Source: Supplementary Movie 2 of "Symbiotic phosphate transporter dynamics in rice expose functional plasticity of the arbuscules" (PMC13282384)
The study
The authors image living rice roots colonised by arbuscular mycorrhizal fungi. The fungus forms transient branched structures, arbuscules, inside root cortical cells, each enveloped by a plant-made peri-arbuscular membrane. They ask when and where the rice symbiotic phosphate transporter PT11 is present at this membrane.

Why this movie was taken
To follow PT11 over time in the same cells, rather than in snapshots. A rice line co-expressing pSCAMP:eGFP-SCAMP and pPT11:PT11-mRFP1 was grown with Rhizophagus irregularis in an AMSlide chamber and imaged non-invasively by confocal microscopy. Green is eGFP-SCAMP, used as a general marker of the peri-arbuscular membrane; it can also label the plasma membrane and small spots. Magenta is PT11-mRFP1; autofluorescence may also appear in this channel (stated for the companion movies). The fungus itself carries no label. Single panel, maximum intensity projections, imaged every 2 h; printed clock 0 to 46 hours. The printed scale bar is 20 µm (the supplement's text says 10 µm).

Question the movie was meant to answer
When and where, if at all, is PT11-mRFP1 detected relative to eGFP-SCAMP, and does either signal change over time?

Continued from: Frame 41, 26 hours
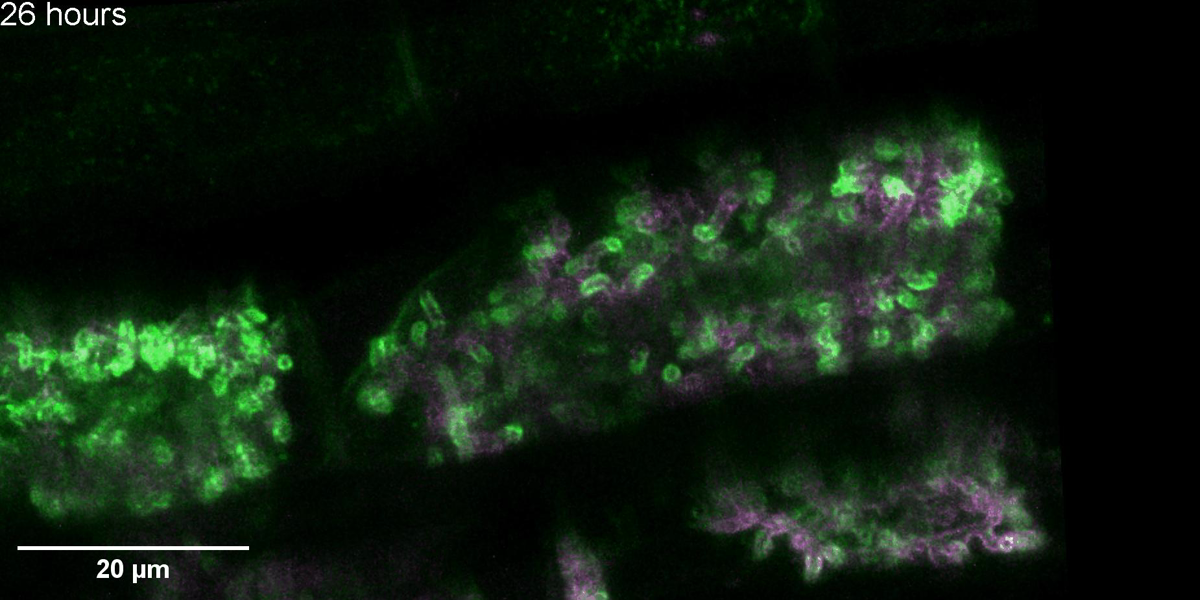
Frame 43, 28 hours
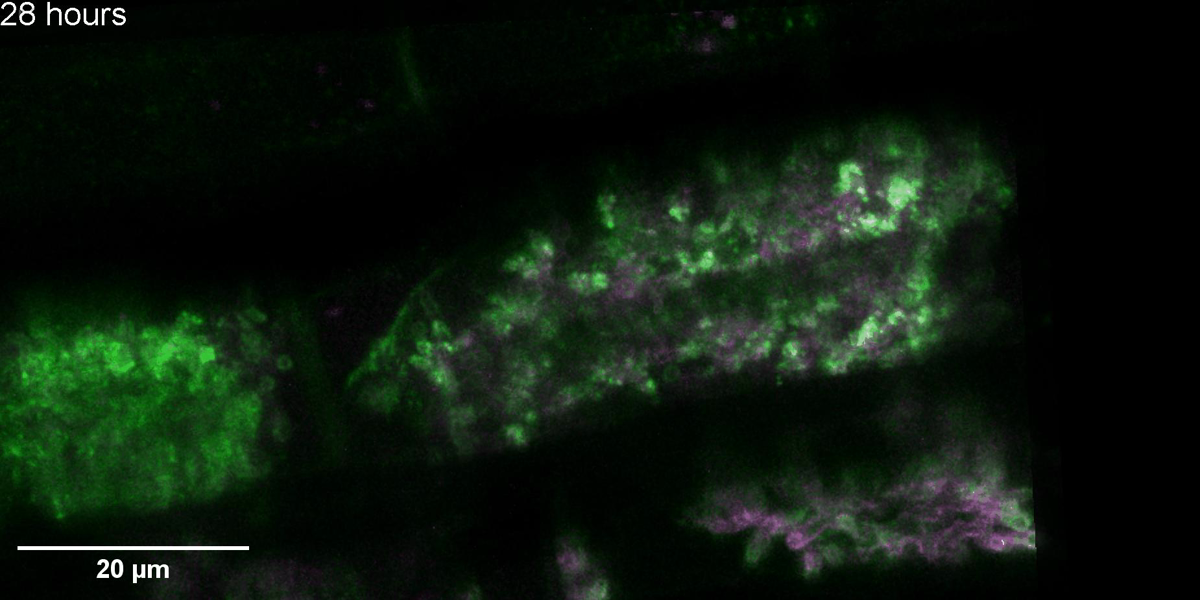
The two older arbuscules now appear to be losing their fine-branch architecture, while the third remains intact and rich in PT11. In the neighbour, most SCAMP rings and fingers merge into a dense, diffuse mass that pulls back about 2 µm from its end, leaving a few faint rings. In the large arbuscule, smooth loops give way to irregular clumps and tiny spots, and the bright membrane retreats about 5 µm at the far end, leaving only a dim zone.

Fungal branches are probably collapsing, with their host membrane crumpling or fragmenting; the small spots could be membrane being internalised. PT11 loss accompanies this step in the neighbour: its PT11-mRFP1 drops by about two thirds by 28 hours, against a third for SCAMP, so SCAMP outlasts it. The large arbuscule still carries most of its PT11, now on the clumps as well as the meshes, so its branches lose their shape before the transporter goes. The third arbuscule's branches stay recognisable and PT11 rises relative to SCAMP, which argues against general defocus. However, SCAMP spots fade in the upper cell, so a local depth change could contribute. The paired changes make my earlier tilt explanation for the neighbour less likely.

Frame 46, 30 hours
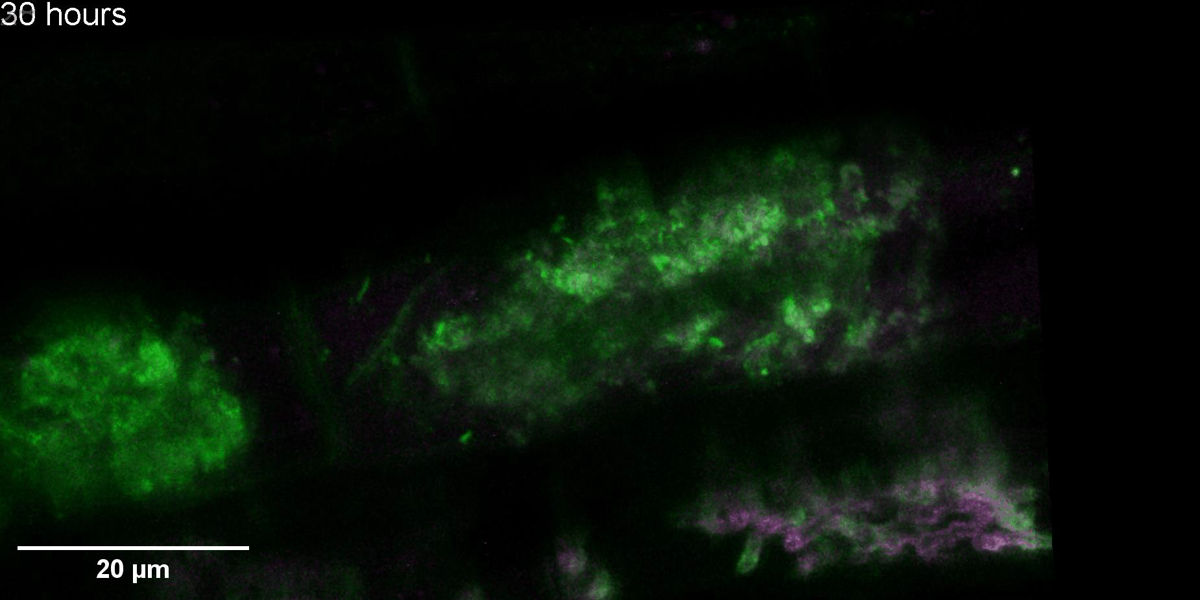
Both older arbuscules are now collapsing in earnest. The neighbour's SCAMP-labelled membrane rounds into a dense, coarsely folded mass, pulling back about 1.5 µm at its end and more at the corners. In the large arbuscule, clusters on the flanks disappear, bright membrane retreats about 6 µm from the far end, and SCAMP condenses along the middle; the faint far-end loops are leftover 28-hour signal. As fungal branches shrink, their host membrane probably packs together while the cell regains the space. This makes a local depth change a weaker explanation for the 28-hour changes.

The large arbuscule now loses PT11 abruptly: by 30 hours its PT11-mRFP1 falls by nearly half and the meshes are barely detectable, so the loss coincides with collapse, as in the neighbour. A faint, even PT11-channel haze fills the rest of its host cell to the borders but not the arbuscule-free upper cell. This fits acid-tolerant mRFP1 reaching the vacuole as PT11 leaves the membrane; companion recordings of this line show the same filling more strongly. Autofluorescence is less likely but not excluded. Small SCAMP spots and rods outside the mass could be detached membrane or endomembrane compartments.

The third arbuscule keeps its branches and PT11-rich mesh, so collapse and PT11 loss follow each arbuscule's own stage.

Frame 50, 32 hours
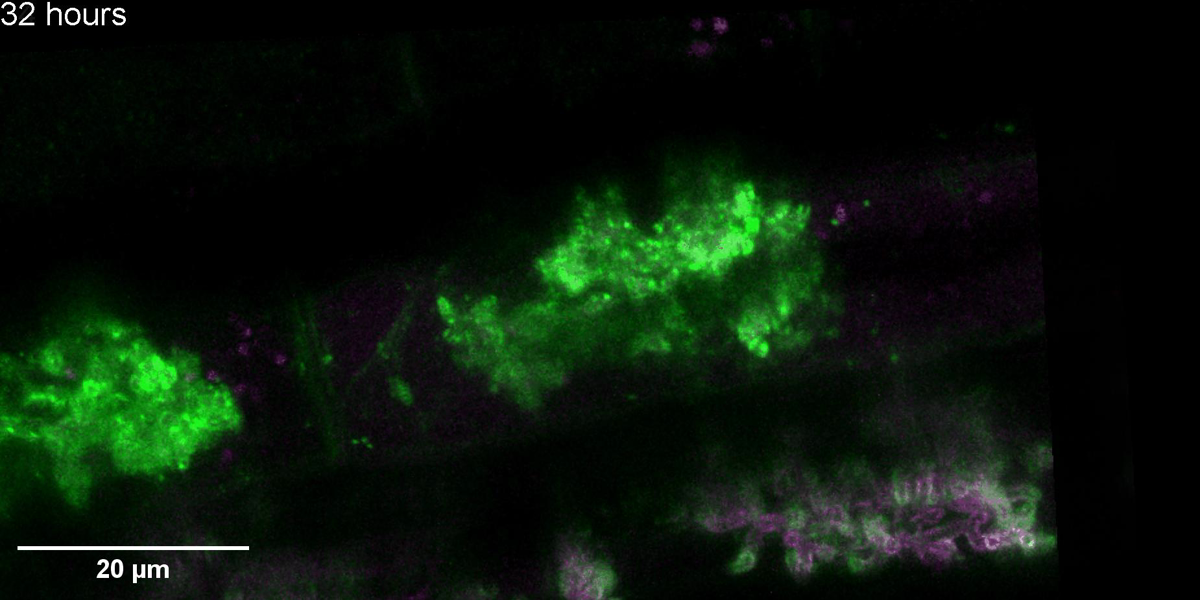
Collapse continues in the two older arbuscules, and their host membrane is compacting. The large arbuscule's SCAMP-labelled membrane pulls back about 4 µm at the far end and 2 µm at the near end. It then condenses into bright, knobbly clumps, with PT11 meshes no longer resolvable. The neighbour's end barely moves, but its mass becomes coarser and brighter, with small ring-like bodies. SCAMP brightening as outlines shrink probably reflects crumpled membrane packed more tightly, although continued SCAMP delivery or a depth change could add to it.

The PT11-channel haze grows by about half at the large cell's near end and still fills this host cell, while the upper, arbuscule-free cell stays dark between its spots. This again fits mRFP1 from retrieved PT11 collecting in the vacuole. Clusters of small rings and spots in this channel also appear just outside both masses. They could carry retrieved PT11-mRFP1, but similar spots sharpen in the upper cell, so autofluorescent plastids are at least as likely.

The third arbuscule keeps its length and PT11-rich mesh. Its crisper fingers and rings, several carrying both markers, may partly reflect better focus.

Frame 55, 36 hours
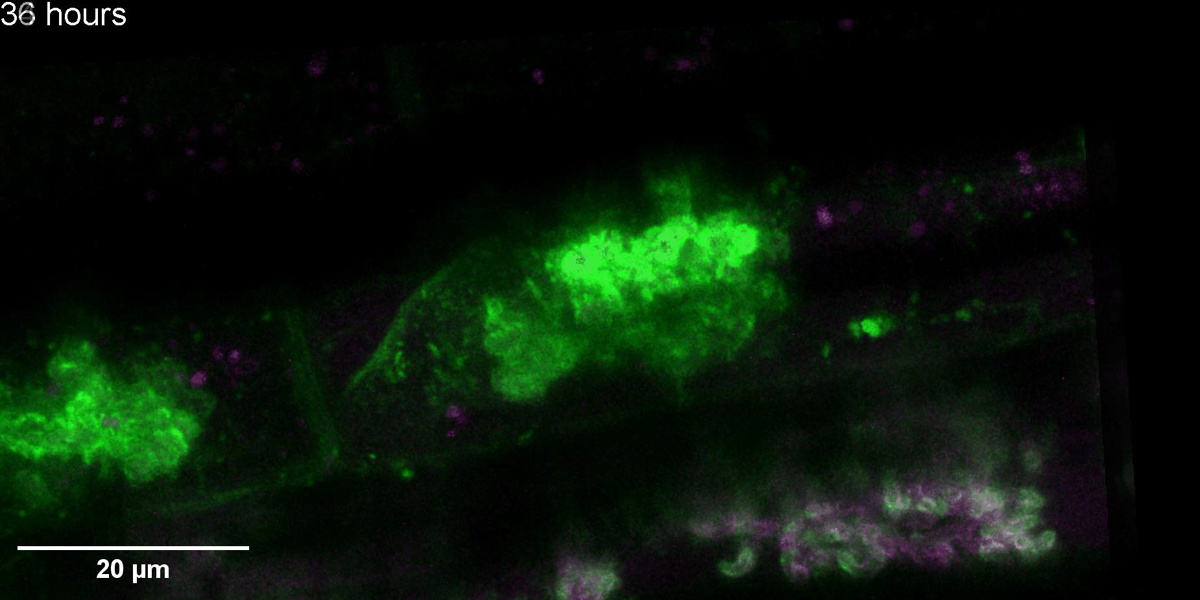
The two older arbuscules keep collapsing, and their SCAMP-labelled membrane outlasts resolvable PT11. The large one shortens by about 3-4 µm at each end, mostly in the first two hours. Its separate knobs then merge into a dense, near-saturated band beside smoother, dimmer lobes, probably membrane folded tightly around shrinking branches. The neighbour's end withdraws about 3 µm, and its ring-like bodies blur into a smoother mass.

The host cell still appears structurally organised: in the vacated space, a SCAMP-lined curved strand sharpens near the large arbuscule, with rods and spots beside it. It could be plasma membrane, a cytoplasmic strand or membrane around a remaining hypha. Bright SCAMP bodies appear beyond the far end by 36 hours, possibly endomembrane compartments or detached membrane.

PT11-channel spots multiply and shift in the upper, arbuscule-free cell, further favouring autofluorescent plastids over retrieved PT11. The third arbuscule retains its length and PT11 mesh, but its far-end curls look more SCAMP-rich. That could be early PT11 decline or a depth change.

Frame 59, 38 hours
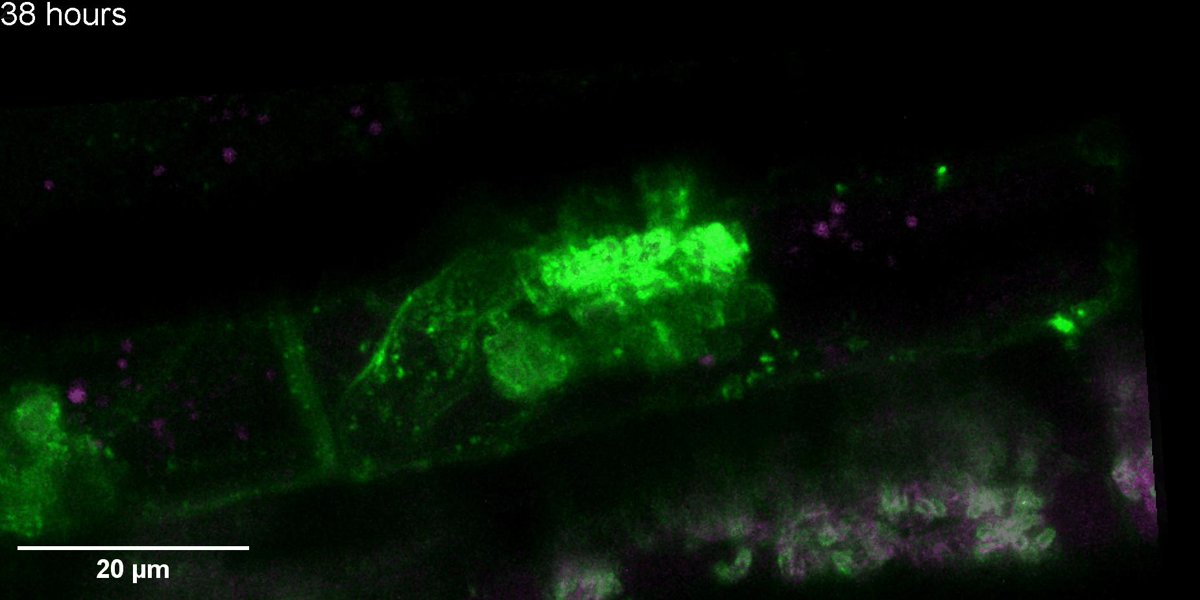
The neighbouring arbuscule's collapse has accelerated sharply. Its dense SCAMP-labelled mass withdraws about 10 µm in two hours, against about 3 µm over the previous four, leaving only small fragments nearby. The cell border stays in place, so this is not field drift; compaction or bulk displacement of the dying arbuscule is likely. PT11-channel spots, probably autofluorescent plastids, now occupy the vacated space, suggesting that the host cytoplasm is reorganising there.

In the large arbuscule, one smooth lobe rounds into a discrete ball about 7 µm across, while the lower flank dims and the bright band resolves into tightly packed rings. Collapse therefore appears to proceed lobe by lobe. The curved SCAMP strand now joins a branching network studded with spots, which favours cytoplasmic strands in a living host cell, although their role in clearance is unknown.

The third arbuscule keeps its length and PT11-rich mesh. Another cluster carrying both markers is newly visible mainly because the imaged area shifted.

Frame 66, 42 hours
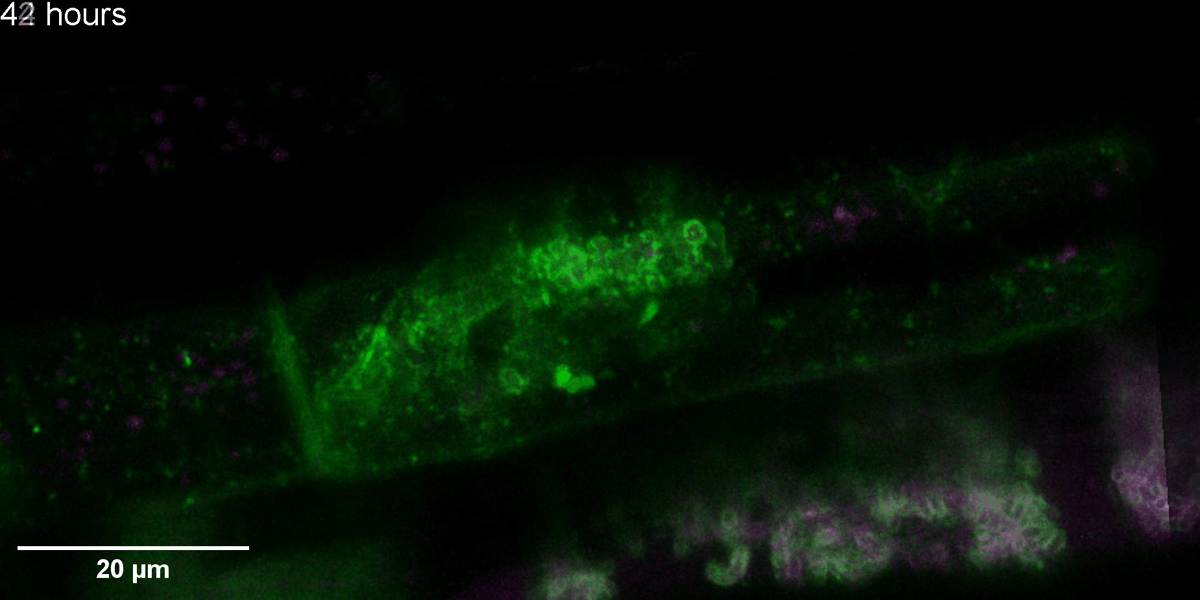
The two older arbuscules have moved from compaction to loss of host membrane. In the neighbour, the SCAMP mass breaks into dim patches by 40 hours and is gone from view by 42, leaving dispersed spots. It was probably dismantled, though part may have slipped past the field edge.

In the large arbuscule, the near-saturated band dims and resolves into small rings, including one about 2 µm across. The 7 µm ball separates from the cytoplasmic strand, then fades nearly away as compact SCAMP bodies appear at its edge. Membrane may be degraded or retrieved into these bodies; in other plants, arbuscule collapse involves induced hydrolytic enzymes. The third arbuscule keeps its SCAMP loops and PT11 mesh, so general bleaching is unlikely.

The host cell appears to outlive its fungus: SCAMP strands and cortical spots sharpen along it, although a depth change could contribute. PT11 meshes remain unresolvable here. The overlapping clock digits show a 42-44 hour blend, so the final fading is provisional.

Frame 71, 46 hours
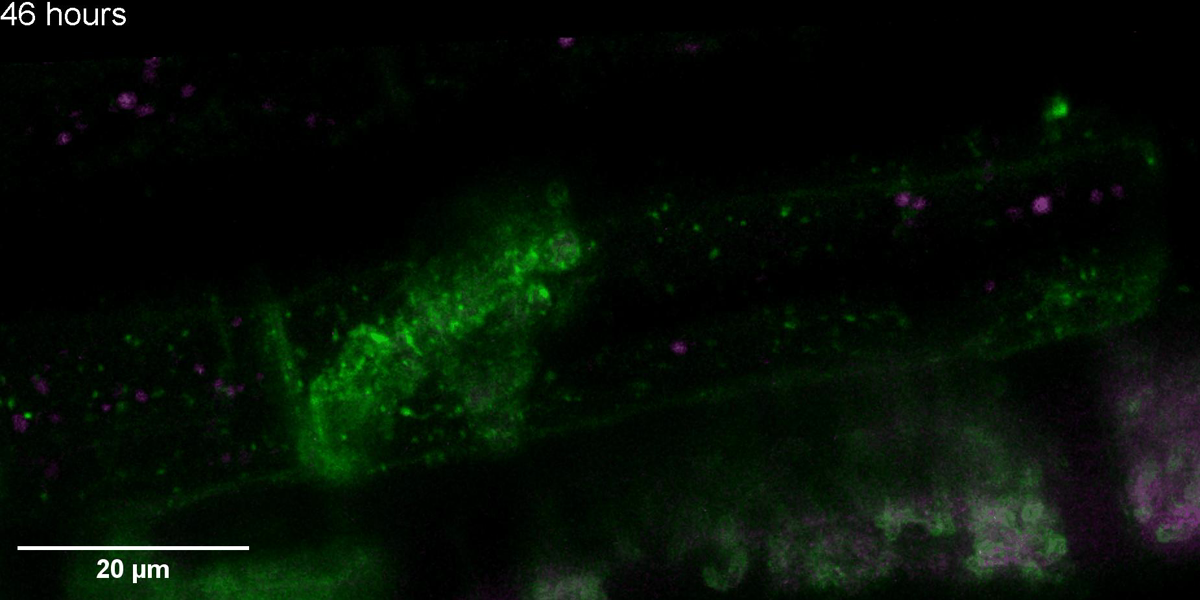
The large arbuscule now collapses abruptly, as its neighbour did: its far end withdraws about 12-13 µm between 42 and 44 hours, then holds to 46. The cell border stays in place, so the remaining SCAMP-labelled membrane has been dismantled or drawn back into a dense, ringed band against it. The compact SCAMP bodies persist through 44 hours but vanish by 46, fitting transient clearance compartments, though they may have moved out of view.

The host cell keeps its plasma membrane outline and its spots, some mobile, around a dark, probably vacuolar space, which strengthens the case that it outlives the arbuscule. Faint PT11-channel signal within the collapsed clumps is ambiguous, since degenerating arbuscules can autofluoresce.

The third arbuscule keeps its extent, but PT11 mesh and loops blur by 46 hours, perhaps early decline or defocus. Overall, the two markers change in sequence: SCAMP appears before PT11, PT11 accumulates around fine branches, and SCAMP outlasts it through collapse.

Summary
Rice cortical cells wrap each branch of an arbuscule in peri-arbuscular membrane, where PT11 is known to import phosphate. At 0 hours, SCAMP-labelled membrane already surrounded a probable trunk with a few small loops at its end. Finer loops spread by 2-4 hours, and by 8-10 hours the large arbuscule had nearly stopped expanding. PT11-mRFP1 appeared on fine branches at 4 hours and was strong by 8-12. It dipped at 14 but stayed on the membrane, while branch ends lengthened into SCAMP-rich fingers. Outlines held until about 24 hours. From 26-28 hours the two older arbuscules began to contract, probably as fungal branches collapsed; each lost PT11 sharply in this phase, and their membrane compacted into SCAMP-bright masses. The neighbour's mass was gone from view by 42 hours. The large one withdrew abruptly at 42-44 hours, leaving a remnant against the cell border inside an apparently intact host cell. A third arbuscule appeared at 12-14 hours, gained PT11 from 18, and kept both markers to 46.

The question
Yes for the order of events. SCAMP precedes PT11: at 0 and 2 hours the membrane lacks detectable PT11. PT11-mRFP1 then overlaps SCAMP around fine branches (4, 8 hours), while the trunk stays mainly SCAMP. PT11 persists through the mature stage: after a modest dip it is nearly level at 14-20 hours, then declines, earlier and more in the neighbour. The steepest loss comes with collapse, at 26-28 hours in the neighbour and 28-30 in the large arbuscule; meshes are unresolvable by 32, while SCAMP brightens, compacts and outlasts them. The third arbuscule repeats the onset (14-24 hours), and its persistent PT11 argues against general bleaching. Less certain are exact onset, limited by detection and 2-hour sampling; the slow decline, since local bleaching or depth may contribute; and absence from trunks and tips, since projections merge depths. Three arbuscules from one root show no variation between plants.

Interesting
First, SCAMP-rich fingers project from PT11-rich meshes (8-24 hours). Tips could be sites of membrane addition or exclude PT11. The pattern is fairly certain, its cause is not; photobleaching recovery with an exocyst marker, imaged as single optical sections, could separate these.

Second, PT11 loss is tied to collapse. PT11 fell by about two thirds in the neighbour and nearly half in the large arbuscule within single 2-hour steps as each collapsed, and in the large one branches lost their smooth shape first. A PT11-channel haze then filled its host cell (peak 32-34 hours), but not an arbuscule-free one; companion movies show this more strongly. Retrieved PT11-mRFP1 probably reaches the vacuole. In earlier work, PT11 was likewise undetectable in degenerating arbuscules, and loss of *Medicago* PT4 causes early degeneration (PMC13655796), so causality could run either way. I am confident of the coincidence, moderately sure of the vacuole. Photoconvertible PT11 with a vacuole marker would test the route, and sustained PT11 whether lifespan changes.

Third, collapse was uneven: slow compaction, then withdrawals of about 10-13 µm in two hours, with transient SCAMP bodies (36-44 hours) and mobile spots in a surviving host cell. This suggests staged clearance. The withdrawals are clear, but the bodies' role is a guess. Faster imaging with a labelled fungus and vacuole, autophagy and plastid markers would test it.

